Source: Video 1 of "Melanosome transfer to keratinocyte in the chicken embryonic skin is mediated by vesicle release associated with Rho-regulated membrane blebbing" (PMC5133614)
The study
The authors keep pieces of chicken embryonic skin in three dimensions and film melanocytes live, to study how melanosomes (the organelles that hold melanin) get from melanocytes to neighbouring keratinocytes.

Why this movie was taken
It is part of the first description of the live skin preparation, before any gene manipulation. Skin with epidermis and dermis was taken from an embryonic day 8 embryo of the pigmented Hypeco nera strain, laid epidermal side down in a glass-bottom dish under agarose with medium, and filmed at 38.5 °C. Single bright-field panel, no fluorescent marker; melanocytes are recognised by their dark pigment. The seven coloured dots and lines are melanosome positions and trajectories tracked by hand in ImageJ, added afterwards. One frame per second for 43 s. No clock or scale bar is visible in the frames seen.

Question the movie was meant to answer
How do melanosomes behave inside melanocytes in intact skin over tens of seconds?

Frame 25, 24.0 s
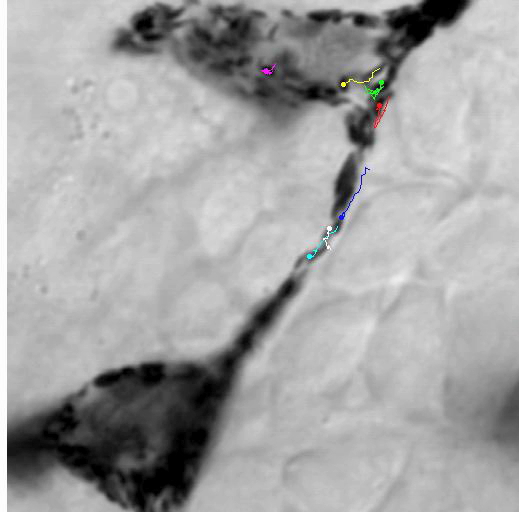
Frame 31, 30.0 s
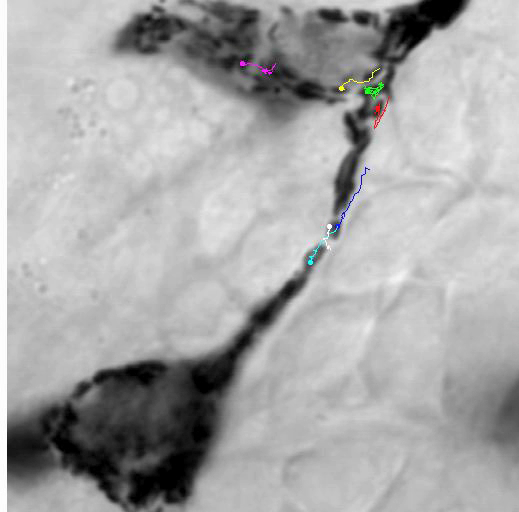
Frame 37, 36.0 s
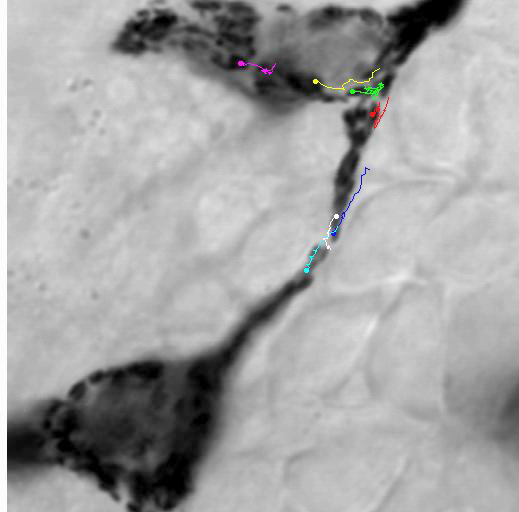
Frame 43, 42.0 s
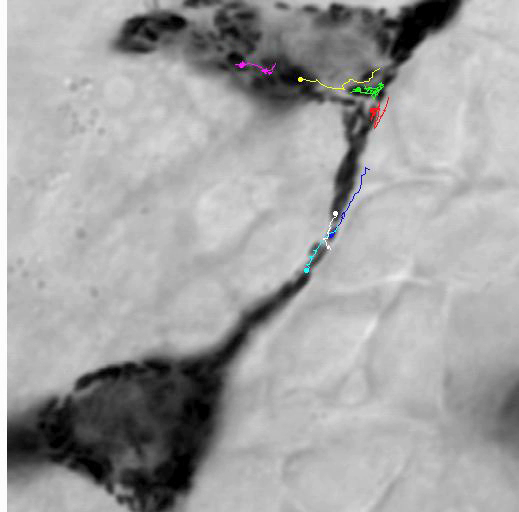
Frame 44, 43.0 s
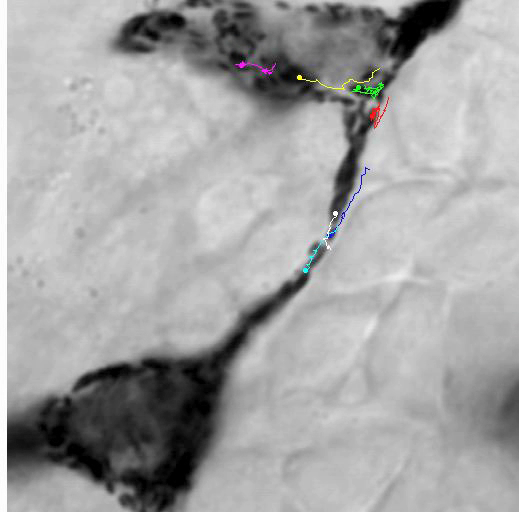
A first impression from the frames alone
A nearly straight process folds into a fixed, angular kink after its pull toward the cell has ended. The process is nearly straight through about 24–25 s, curved by 33 s, and sharply angled by 38–43 s, always at the same point. Rigid tissue drift cannot bend it. A kink that localises and stays suggests the process buckles under slack or compression, perhaps as the earlier tension is released, or is held by an adhesion at that point. The bend bulges toward a pale round profile beside the process, so simple pushing by that neighbour is unlikely. Dendrite mechanics during transport in intact skin are not covered by the background.

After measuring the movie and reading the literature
Pigment cell arm bends slightly with one neighbour
In one movie, one thin pigmented arm of a chick skin melanocyte becomes slightly more bent over about 15 seconds, by a fraction of a micrometre, while the skin cells on one side shift with it and the two pigment cell bodies come no lastingly closer, so buckling after a released pull is not supported and the cause stays unknown.

What cannot be tested comes first: this is one process in one movie, in one bright-field plane. No other opened movie can repeat it, and the force behind the bend cannot be identified.

What is seen: the pigmented arm of the lower melanocyte changes shape. After removal of about 7 px of drift in each direction, its base moves 6-7 px one way and its outer end about 8 px the other. Both edges of the dark band move together, so this is not just one melanosome slipping along a side. The angle between its halves rises from about 0 to 8-10 degrees by frame 32 and stays.

The description is too strong. This is a bow of about 0.2 um over 5 um plus a swing, not a fold; scale is inferred from Fig. 1d. A 3 px bulge was there in the first frames and grew to 6.7 px. The sharper corner further out is partly the arrangement of melanosomes.

Buckling needs the ends to come closer. The two cell bodies do not lastingly do so: apart from a brief -2.4 px at frame 31, they end 2.5-3.5 px further apart out of 278, by a measure that recovers an imposed 8 px shortening. Local shortening remains untested. The earlier pull was not measured.

Do the neighbours bend too? On the left, partly. With the arm masked, the far-left tissue shifts in a similar pattern and follows the arm in time from frame 22 on (r 0.97). This shift is larger than anywhere else tested (0 of 937 overlapping pairs). The apex lies near a cleft between two left cells.

Three results go against the idea that tissue simply carries the arm. In the first frames the left tissue had almost the same shift while the arm was not bent that way; the near-right cell does not follow (both); and the arm moves two to three times as far as the far-left tissue. The arm may be pulling its neighbour instead. A change in depth is not excluded, though background sharpness was steady.

The paper does not mention the bend, its Fig. 1d nearly crops it out, and Figs 2-4 do not address it. The nearest paper opened shows axons that buckle on release of stretch and then straighten. What is left is one small, real, unexplained bend. Interest is low.

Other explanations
1. Buckling from slack or end shortening (first reader): about 8%. For: real, localised, lasting bow. Against: separation of the two melanocyte bodies does not fall lastingly: -0.9 to +0.9 px at frames 22-28, -2.4 at frame 31, then +2.5 to +3.5 px of 278 at frames 40-44; an imposed 8 px shortening was recovered as 8.1. Limits: whole-pixel matching, upper-body match down to 0.74, and shortening local to the segment or in depth is untested; the transient -2.4 px at frame 31 is the one hint in its favour. The 'earlier pull' was not measured.
2. Active movement of the process or its cells, dragging the left neighbour: about 25%. For: process moves more than tissue, left swing is local, left tissue did not predict the process in early frames. Against: nothing identifies the force.
3. Tilt or focus shift altering the projection: about 12%. For: single plane, non-uniform drift, jumps. Against: steady background sharpness and coherent edges. A z-stack is needed and does not exist.
4. Melanosome rearrangement in an unlabelled envelope: about 5% for the main bow, more for the distal corner. For: two lanes in frames 1-27. Against: both edges move alike. Remainder: none of these.

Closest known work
Nearest: PMC5660205 (opened at search words): Drosophila axons buckle when an imposed stretch is released, then straighten over about 5 min. Same: a slender process bends. Different: imposed strain, neurons, and they straighten; here no end shortening was found and the bend persists to the end. PMC5133614 (opened, source): same movie, bend not mentioned. PMC3069964 (opened at search words): melanosome lateral motion and microtubule curvature in Xenopus melanophores, not process bending. PMC7293304 (opened at search words): caveolae and contractility shape melanocytes, not bending in skin. Other searches gave nothing closer. Left as new: only one descriptive case in intact skin.

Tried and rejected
Full-length tracing jumped at gaps between melanosomes; only the lower segment was used. Chord-based maximum deviation was dominated by end errors in frames 12-25. Chained landmark tracking followed moving melanosomes; replaced by silhouette matching. Unmasked near-process patches can carry the process's halo; their close match (-4.6 to +5.9 px) shrank when masked. The a check synthetic control applies to the unmasked method; no such control was run on the masked one. The right-hand bright line may be a halo and is not counted. Near-right patches by the tip gave implausible axial shifts. The first run of the timing test stopped on an error and was rerun. My first wording, that neighbouring tissue carries the process, was narrowed after the early-frame and right-side results of a check went against it.

